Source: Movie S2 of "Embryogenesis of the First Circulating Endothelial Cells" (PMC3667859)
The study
The authors film live transgenic quail embryos, cultured ex ovo, to study endothelial cells during early blood vessel formation, and ask whether any of them circulate in the blood, and from where.

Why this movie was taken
It is a wide-field recording of an otherwise untreated Tg(tie1:H2B-eYFP) embryo, staged HH7 to HH14. Left panel: DIC, showing anatomy. Right panel: Tie-1 H2B-YFP fluorescence (white), a nuclear label, so each dot is a nucleus or a group of nuclei. Tie1 marks endothelial and endocardial cells, and is also expressed in early haematopoietic stem cells. The embryo is seen from the ventral side, so its anatomical right is on the left. Each panel is a montage of eight overlapping fields; tile edges can show, and black areas lie outside the montage. Several focal planes were captured per time point. The white box and circles are author annotations. About 8 min between frames; the printed clock runs 0.00 to 29.26 h. Scale bar 100 µm.

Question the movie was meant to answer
How do Tie1-YFP cells behave over this period, and do any enter the bloodstream; if so, where and when?

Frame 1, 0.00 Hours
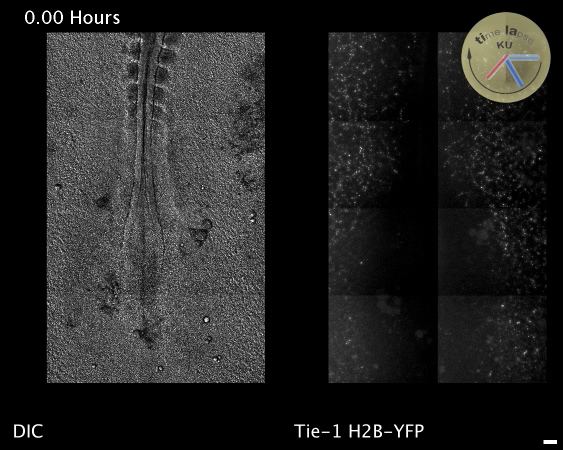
The posterior trunk of this quail embryo is still laying down its axis while its first vessel-forming cells are already scattered alongside. Somites are budding off in pairs beside the neural tissue, with about four pairs in view. Behind them the paraxial mesoderm is unsegmented, and the neural plate flares open toward the regressing primitive streak.

Tie1-positive nuclei, presumably mostly endothelial cells and their precursors, populate the lateral mesoderm on both sides. They come closer to the axis at somite level and stay far lateral around the streak, leaving the midline almost empty. This pattern fits vasculogenesis following the head-to-tail maturation of the embryo. The nuclei form a loose scatter, with no aortic cords evident, though a nuclear label cannot show cell outlines or lumens.

In avian embryos generally, such angioblasts emerge from mesoderm, link into a plexus and assemble paired dorsal aortae, while extraembryonic blood islands supply the first blood cells. Flow starts only after the heart beats and the vessels connect. The heart lies outside this field, and no circulation can be judged from one frame. The recording can test whether Tie1 cells stay in vessel walls or some detach into flow, although early haematopoietic cells may also carry the label.

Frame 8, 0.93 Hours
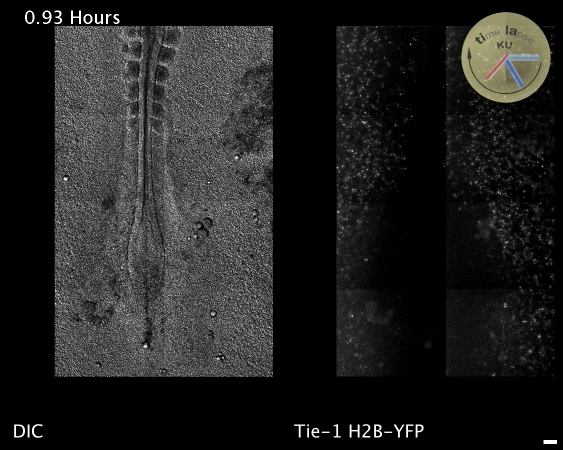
The embryo is adding segments at its tail end while its vessel-forming cells are still organising. The paraxial mesoderm now shows a clear cleft behind what was the last visible block, so about five somite pairs are in view. One new pair in just under an hour roughly fits the 90-minute segmentation rhythm known from avian embryos. The neural plate behind them has sharper edges, probably because its folds are rising and drawing together, although the flare has hardly moved.

The Tie1-positive nuclei keep their head-to-tail gradient: dense beside the somites and forward presomitic mesoderm, sparse and lateral around the streak. They still form a scatter, with no row that would mark an aorta. None shows the rapid, directed displacement expected of cells carried by flow, though 8-minute sampling could miss it.

One caution about my earlier note: uneven illumination darkens the tiles near the axis, so the midline may be less empty than it looks.

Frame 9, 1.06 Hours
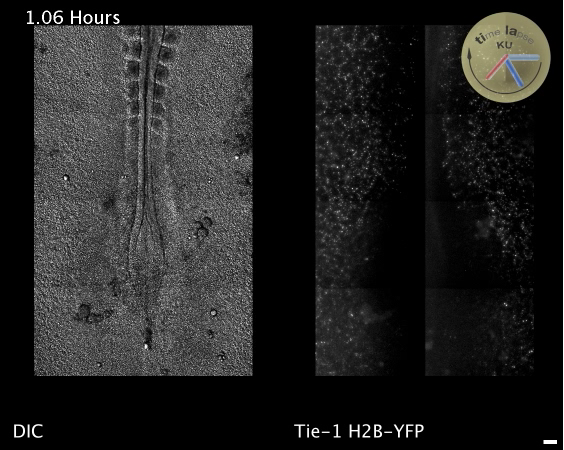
The embryo has hardly changed in these 8 minutes: about five somite pairs remain in view, and the neural plate flares just as widely above the streak. Its inner edges look crisper, but without narrowing this is more likely a change of focus than fold closure. The extra Tie1-positive nuclei on the embryo's right are not newly made, because the recorded area has shifted to include more lateral tissue.

That wider view does refine the pattern. Angioblasts, or early endothelial cells, also lie lateral to the streak on the right, mirroring those on the left, so the posterior population is less sparse than I described. The strip just left of the axis is now better lit and still holds few nuclei, which supports a real medial gap, probably where these cells have yet to gather into aortae. The cells still form a scatter, and nothing indicates circulation.

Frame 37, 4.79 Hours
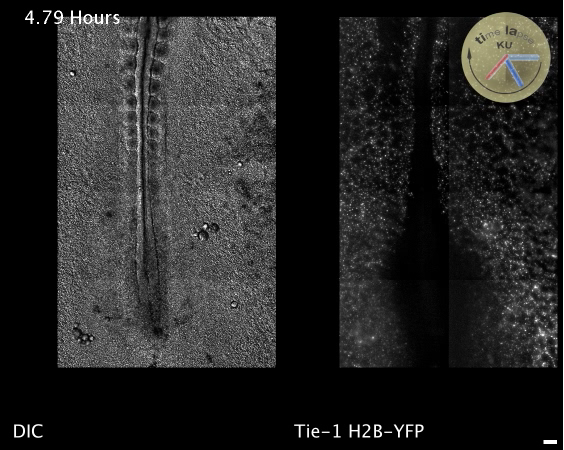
The vessel-forming cells are starting to pattern as the axis lengthens. Tie1-positive nuclei now reach the somites and form narrow bands along both sides of the midline. The medial gap has narrowed from the head end backward and stays wide around the tail end. These bands are probably forming the paired dorsal aortae. Angioblasts migrating inward or medial mesoderm newly switching on Tie1 could both supply them, and better lighting of the medial tissue makes them clearer.

Lateral on the embryo's left, nuclei surround rounded, cell-poor islands, as expected of a primary plexus. Brighter clusters farther back may be blood islands, but part of that tissue has only just entered the view.

The embryo now shows about seven somite pairs. The open neural plate has narrowed and retreated tailward, consistent with fold closure and convergence, while tissue at the streak condenses, probably into the early tail bud. No Tie1 cells are visibly carried by flow.

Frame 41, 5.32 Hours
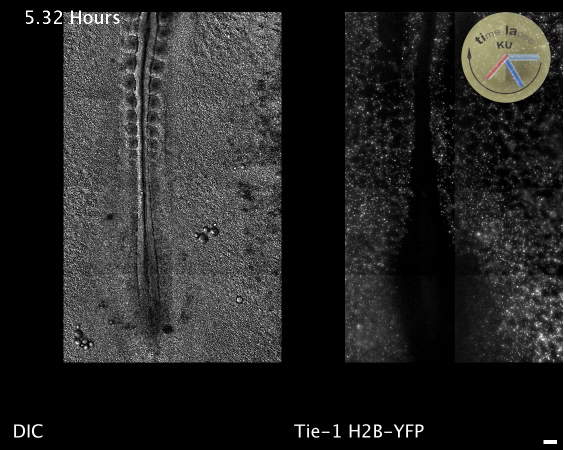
The vessel-forming cells are continuing to sort into a network as the trunk matures tailward. Beside the somites, Tie1-positive nuclei now outline small, rounded, cell-poor islands more clearly, on the embryo's right as well as its left, so the primary plexus seems to be forming on both sides. The cells are probably gathering into cords around avascular gaps, as known from other avian embryos, although nuclei alone cannot show whether these cords are joined or hollow. The narrow row along the left of the midline also reaches slightly farther back, consistent with the aortic primordium extending tailward by recruitment or new Tie1 expression. Tissue around the tail end still has few labelled nuclei near the midline.

The neural plate edges draw closer over this half hour, shortening the open flare, and another somite boundary is emerging behind the last pair, making about eight pairs. Nuclear positions shift only gradually, so nothing indicates cells carried by flow.

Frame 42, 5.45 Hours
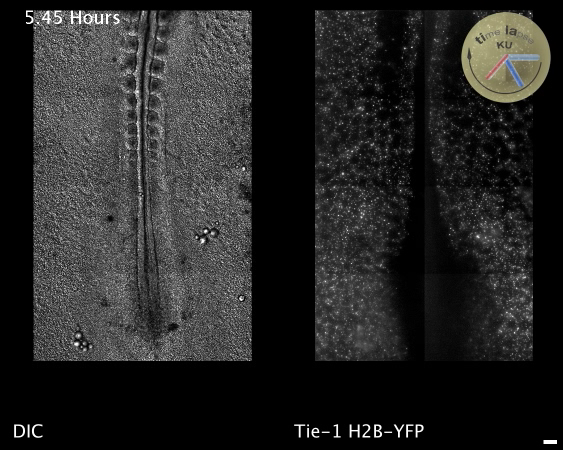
The embryo has changed little in these 8 minutes: about eight somite pairs remain, and the neural folds and condensed tail tissue look much the same. The extra labelled nuclei on the embryo's right are not newly made, because the recorded area has shifted toward that side.

The shift moves the tile seams and so helps separate anatomy from uneven lighting. On the left, beside the unsegmented mesoderm, Tie1-positive nuclei now extend continuously from the medial margin into the lateral plexus. The narrow row I described there was therefore partly cut out by a tile edge, and its apparent tailward extension is weak evidence for aortic growth. Beside the anterior somites on the right, a thin line of nuclei still lies medial to a cell-poor strip, a better candidate for an aortic primordium. The cell-poor islands and the wide gap around the tail end also persist, so both are probably real. Nothing indicates cells carried by flow.

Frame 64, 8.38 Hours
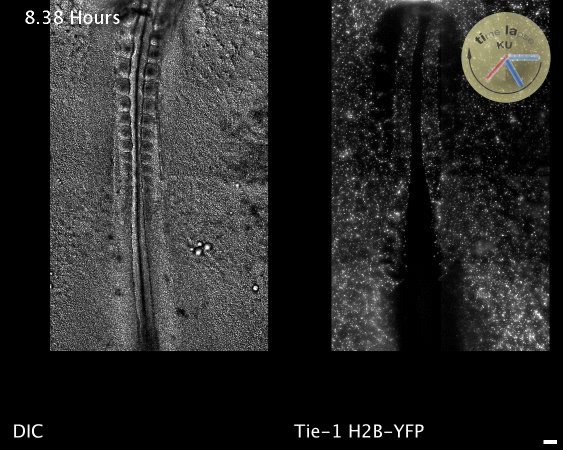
The embryo is assembling its main axial vessels while the body axis extends tailward. Tie1-positive nuclei now form two long bands beside the midline at somite level, each separated from the lateral plexus by a cell-poor strip, most clearly anteriorly on the right. This bilateral pattern strengthens the case for paired dorsal aortic primordia. Behind the somites the bands diverge around a wedge-shaped gap that has narrowed, so recruitment or new Tie1 expression seems to be proceeding head to tail. Open lumens cannot be inferred.

The condensed tail tissue has moved past neighbouring lateral landmarks toward the edge of view, showing axial elongation, and the neural folds are now nearly parallel. About ten somite pairs are visible, partly because the view reaches farther forward.

At the head end, a fold is probably the anterior intestinal portal, with strong Tie1 signal at its rim. The posterior lateral tissue on the embryo's left brightens steadily, by about 60% over these three hours. More cells or stronger Tie1 expression, perhaps in blood islands, would explain a gradual rise, although tissue drifting into a brighter part of the tile could add to it. No cells visibly circulate.

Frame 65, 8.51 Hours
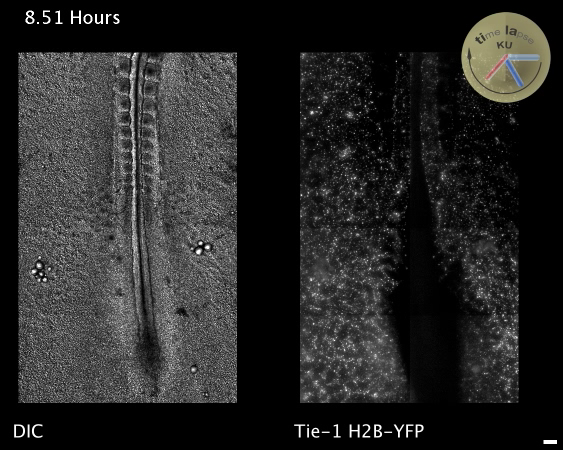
The embryo itself has barely changed in these 8 minutes. The somites, neural folds and lateral tissue stay in register, while the recorded area has shifted tailward and toward the embryo's right. The anterior intestinal portal and the most anterior somites have therefore left the view rather than changed, and the newly seen nuclei on the right are not new cells.

The wider tail view does add anatomy. The parallel neural folds run into a compact mass, probably the forming tail bud with remnant streak behind it, and Tie1-positive nuclei flank this region at a distance without entering the axial tissue. This supports vessel assembly lagging behind axial growth, although tile shading exaggerates parts of the gap.

The posterior lateral tissue on the embryo's left dims by about 30% in this single step although its nuclei stay in place, so its absolute brightness depends on where it lies in the tile. The gradual brightening before the shift could still be biological, but blood island growth cannot be read from it alone. The medial band on the left persists, while its right counterpart is harder to follow beside the anterior somites in the darker tile. No circulating cells are evident.

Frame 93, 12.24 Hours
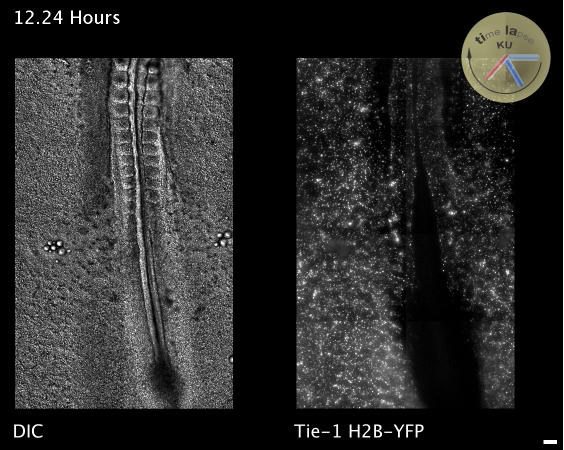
The embryo is consolidating its axial vessels while the tail pulls away from neighbouring tissue. The tail bud has moved roughly 260 µm farther from a dark patch in the lateral tissue, and that patch now lies closer to the neural folds. This fits axial elongation with medial convergence, although the axis also bends toward the embryo's left. The segmented region extends tailward by about two somite pairs.

On the embryo's right, Tie1-positive nuclei now form a clearer row beside the somites, with a cell-poor strip separating it from the lateral plexus. Its earlier faintness was therefore probably tile shading. Bright clusters behind the newest somites stay close to the axis for hours, suggesting a dorsal aortic cord extending tailward. Farther back, short rows of nuclei pointed toward the midline, and the gap then narrowed, as if angioblasts were moving inward. In the same quail line, endothelial movement is known to be biased from lateral to medial (PMC2939056), although new Tie1 expression could contribute here. The gap remains wide around the tail bud.

Nothing indicates circulating cells.

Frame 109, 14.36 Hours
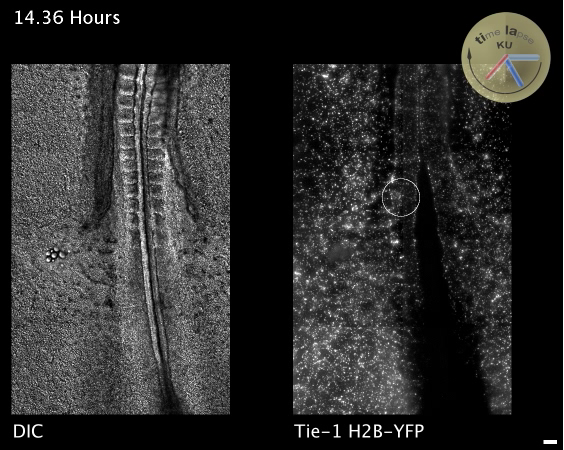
The trunk is extending tailward while its lateral tissues take shape around the forming vessels. Segmentation advances by one or two somite pairs, and the tail bud moves more than 150 µm past the lateral tissue, partly leaving the view.

Beside the somites, a dark strip on each side gradually sharpens and its end reaches tailward, curving outward. It probably marks lateral body folding or an opening coelom. On the embryo's right it coincides with the cell-poor strip between the aortic row and lateral plexus, suggesting a real tissue boundary, although folded tissue could also dim the fluorescence.

The Tie1-positive aortic row persists. The authors circle part of it, and the circle itself slides tailward, so the foremost bright cluster ends at its edge mainly because the circle moves. The cluster itself creeps only about 20 µm headward, while the next one behind holds its place or drifts slightly tailward. That is slow enough for wall cells crawling or tissue stretching rather than flow. In other embryos of this line, aortic endothelial cells move toward the heart, against the flow (PMC2939056). Fainter nuclei remain in the circle, with no unambiguous detachment or circulation, and the midline gap around the tail stays wide.

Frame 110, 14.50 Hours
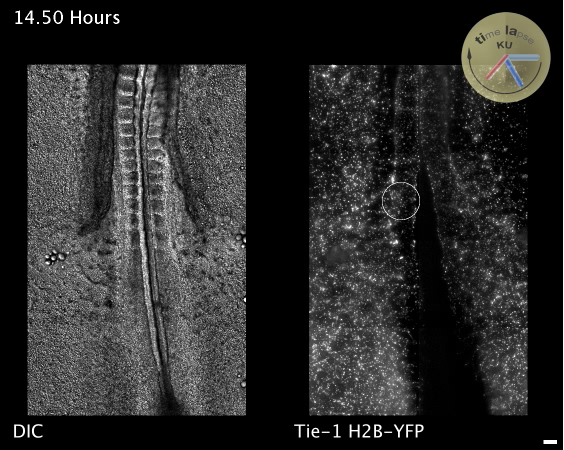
The embryo has hardly changed in these 8 minutes. The somites, neural folds, tail bud and the tailward ends of the dark lateral strips all keep their positions. The newest somite boundaries look sharper on both sides, but the whole DIC image is crisper, so this is probably focus rather than a new pair forming. The recorded area has moved toward the embryo's left, so the extra nuclei there are newly in view, not newly made.

The moved tile edges are a useful check on vessel anatomy. On the embryo's right, the thin Tie1-positive row beside the anterior somites persists, as does the cell-poor strip lateral to it, supporting a real aortic cord. The nearly empty tissue around the tail also remains.

The bright cluster beside the circled region holds its place while the circle itself moves slightly tailward, so its position relative to the circle is not evidence of cell movement. No nuclei are visibly carried by flow.

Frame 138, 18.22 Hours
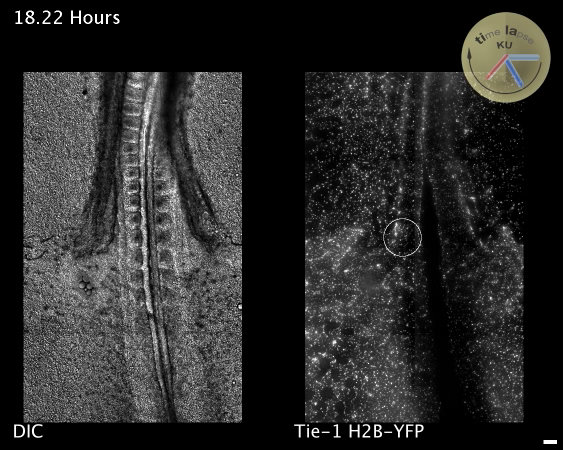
The embryo is folding its trunk as it continues to extend its vessels tailward. The axis adds about two somite pairs, and these now lie beyond the ends of the dark lateral strips, which have darkened and broadened rather than kept pace with segmentation. Near the head end, the embryo's left somites progressively disappear beside the left strip while the neural tube bends, probably from lateral body folding or early torsion.

By about 16–17 hours a transverse crease joins each strip's end. Tie1 fluorescence is hazy and dense behind it, and sparser and more punctate ahead. This could reflect coelom opening or tissue lifting out of focus, so it need not mean endothelial loss.

On the embryo's left, Tie1-positive nuclei now align in an oblique row along the strip, while the right aortic row persists through the circle. Farther back, nuclei lie closer to the midline, and rounded cell-poor islands appear laterally on the right, consistent with a maturing plexus. Circulation would be plausible by this stage, but no cell can be followed into flow here.

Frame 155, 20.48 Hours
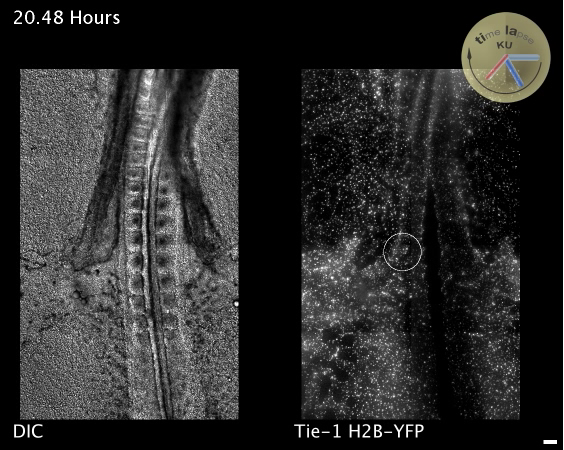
The embryo keeps narrowing and bending its anterior trunk while the axis grows tailward. Both dark lateral strips draw closer together, and the neural tube and somites between them shift gradually toward the embryo's left, as expected of body folding combined with early torsion. About two more somite pairs become distinct behind the strips. The transverse crease also moves tailward by roughly 100 µm, so the folding or lifting tissue is itself advancing, although segmentation stays ahead of it.

Posteriorly, Tie1-positive nuclei fill in closer to the midline on both sides, probably by inward recruitment or new expression. Lateral cell-poor islands on the embryo's right enlarge and partly merge, suggesting plexus remodelling.

The bright aortic cluster at the circle fades into weaker dots over these two hours, and the oblique left row also dims. Defocus in folding tissue could explain both, while dispersal or detachment of aortic cells remains possible. No individual cell can be followed into the bloodstream.

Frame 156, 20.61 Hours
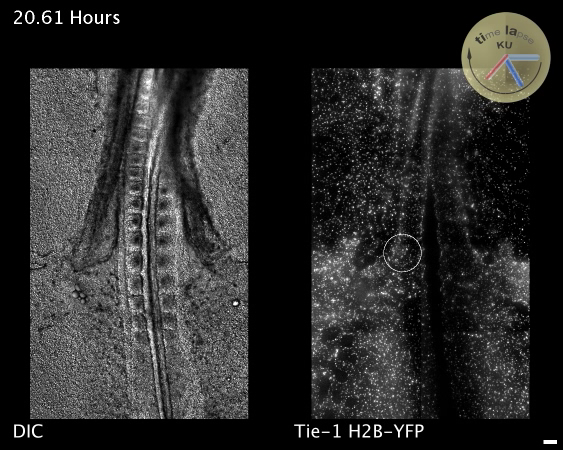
The embryo has hardly changed in these 8 minutes: somites, bent neural tube, dark lateral strips and transverse crease all hold their positions. The recorded area has moved toward the embryo's left, so the Tie1-positive nuclei gained there are newly in view.

That shift helps test the earlier readings. The abrupt change from hazy, dense Tie1 signal behind the crease to sparse, punctate signal ahead stays with the tissue while the tile edges move, and the wider view shows it continuing laterally on the embryo's left. It is therefore probably a bilateral tissue boundary made by folding or lifting, although it still does not show endothelial loss.

Behind the newest somites on the embryo's right, a medial strip darkens abruptly, too fast for cells to have left. Tile shading thus affects this region, which weakens my evidence for nuclei filling in toward the midline there.

Weak dots remain in the circle, and no cell visibly enters flow.

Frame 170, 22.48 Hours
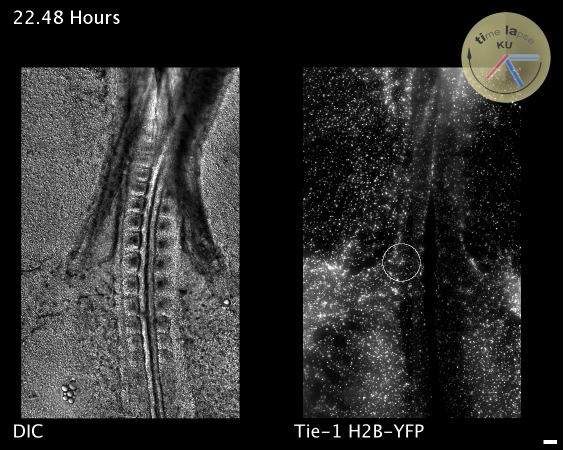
The embryo continues folding and twisting its anterior trunk, so the body wall seems to be closing over the axis from the head backward. The dark lateral strips draw in until they nearly flank the neural tube, and the anterior somites on the embryo's right fade gradually into the shaded tissue. One more somite on the left is also obscured. The strip ends hardly move relative to the somites, so the change is mainly anterior. Segmentation probably adds about one pair behind.

The Tie1-positive cells are increasingly aligned. A short oblique row becomes clear along the tailward end of the left strip, and nuclei ahead of it on the embryo's right gather into brighter clusters along the fold. These are probably vessel segments brought into register and focus by folding, although cells could also be joining them. Nuclei persist in and just behind the circle.

A group of refractile globules drifts quickly tailward, but without matching Tie1 signal, so it is no evidence of circulating endothelial cells. No labelled cell can be followed into the blood.

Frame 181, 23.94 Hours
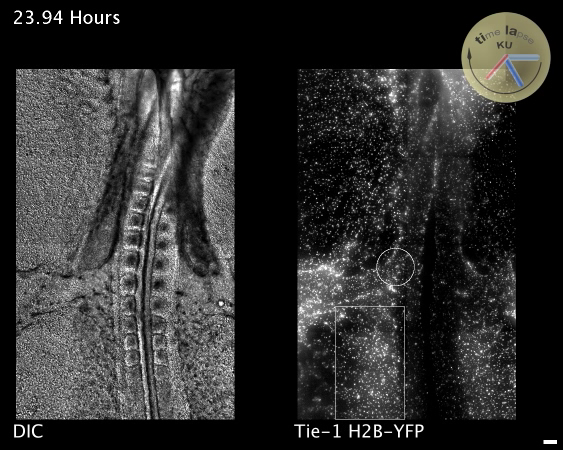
The Tie1-positive cells beside the tailward end of the body folds are lining up into larger tracks, probably as plexus channels remodel into arteries. On the embryo's right, scattered nuclei just behind the circle resolve into oblique rows running from the lateral plexus toward a bright cluster near the somites. Dark lines in DIC become more continuous along similar courses. A forming vitelline artery would fit, since in avian embryos these join the aortae at trunk level, but tissue creasing could also align the nuclei.

A mobile group of Tie1-positive cells also appears, far ahead of the crease. A bright cluster becomes visible lateral to the right body fold at 22.75 hours, moves roughly 80 µm toward the fold by 23.15 hours and merges with nuclei there, which stay brighter afterwards. Nearby nuclei hardly move, so tissue drift or a general focus change does not explain it. Probably it was carried or rolled along a channel toward the inflow region, although no lumen or flow is visible.

At the head end, two pale lobes gradually emerge beside the axis, probably from foregut or heart-inflow folding, and about one more somite pair becomes distinct behind. The authors now box plexus beside the newest somites on the embryo's right, where no stream of departing cells is visible.

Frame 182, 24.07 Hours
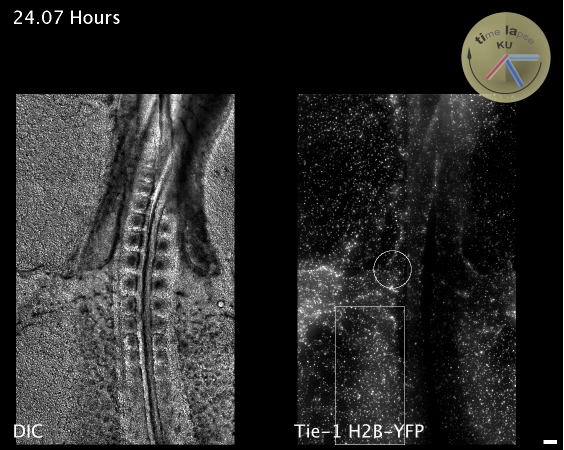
The embryo has hardly changed in these 8 minutes: the somites, neural tube and both body folds keep their positions, and no new somite pair is clear. The recorded area has moved tailward, so the pale lobes at the head end are partly cut off rather than regressing. The tissue gained behind shows unsegmented paraxial mesoderm beside a narrow neural tube, with Tie1-positive nuclei spread along both sides and few over the midline.

The aligned Tie1-positive tracks behind the circle, and the bright cluster near the somites, persist despite the shift, which supports real vessel organisation, probably the forming vitelline artery. The hindmost dark line in DIC looks fainter, however, so its greater continuity in my last note may partly reflect contrast.

In the boxed plexus the haze dims across the whole patch while its nuclei remain, so the medial density I described was partly uneven illumination. This is not cell loss, and no labelled cell visibly enters flow.

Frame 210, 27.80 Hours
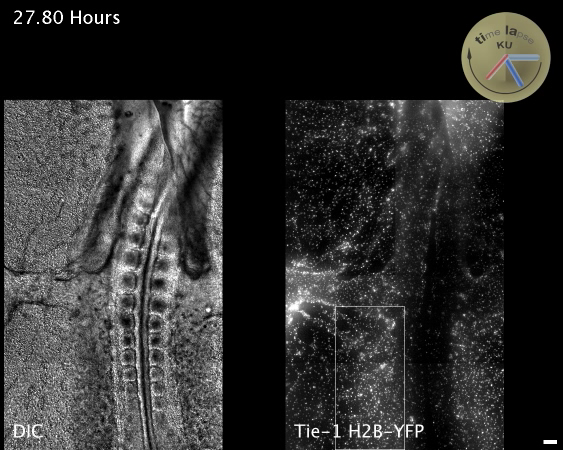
The embryo is consolidating what is probably the right vitelline artery, and small groups of Tie1-positive cells begin to move through the plexus beside it. Lateral to the body fold, nuclei gather into two bright bands enclosing a broad strip of scattered nuclei, and they meet a dense cluster that becomes compact from about 26 hours at the edge of view. Paired dark DIC lines follow the same borders. Endothelial cells are probably joining or rearranging along vessel walls, as when flow remodels a plexus in other avian embryos, although the tissue could also be folding.

In the boxed plexus, bright clusters rare before about 25 hours now appear from one frame to the next and vanish again. One seen at 26.33 hours shifts about 90 µm away from the axis in 16 minutes while fading, yet the surrounding nuclei keep their places, so local defocus is a poor explanation. These are probably loose or weakly attached cells tumbling along vessels. Where they detached cannot be seen.

Ahead of the crease, nuclei align into curved rows beside the fold. About two more somite pairs form, the left fold covers another anterior somite, and a sharp fold edge emerges at the head end, where hazy Tie1 signal strengthens, possibly from inflow vessels.

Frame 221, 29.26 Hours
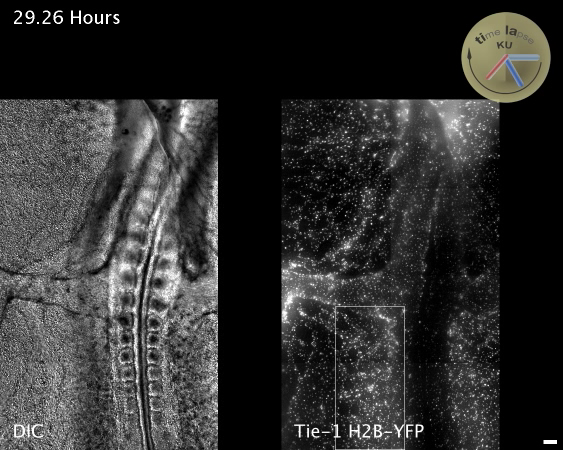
Tie1-positive cell groups are now moving through the plexus while its channels join more directly to the dorsal aorta. In the box, a large bright cluster appears abruptly beside the axis at 28.33 hours and moves away from it over the next three frames, covering about 165 µm in 24 minutes. It splits on the way, and is gone by 28.86 hours. Neighbouring nuclei shift by less than about 10 µm per frame, so this is cell transport rather than tissue drift or general defocus. At 6–9 µm per minute it is far slower than free blood flow, as if the cells tumble along or repeatedly catch on vessel walls. Bright clusters also come and go in the matching plexus on the embryo's left. Their lumens and point of release are not visible.

The hind border of the presumed vitelline artery extends medially as a dark DIC line toward the somites. At its inner end, a curved row of nuclei already present sharpens from about 28.7 hours and turns tailward beside the axis, as expected where an artery meets the aorta, although improving focus could contribute. Ahead of the crease, nuclei form a more continuous curved band beside the body fold. The dense lateral cluster gradually shrinks, through spreading, defocus or departure. Perhaps one more somite pair forms.

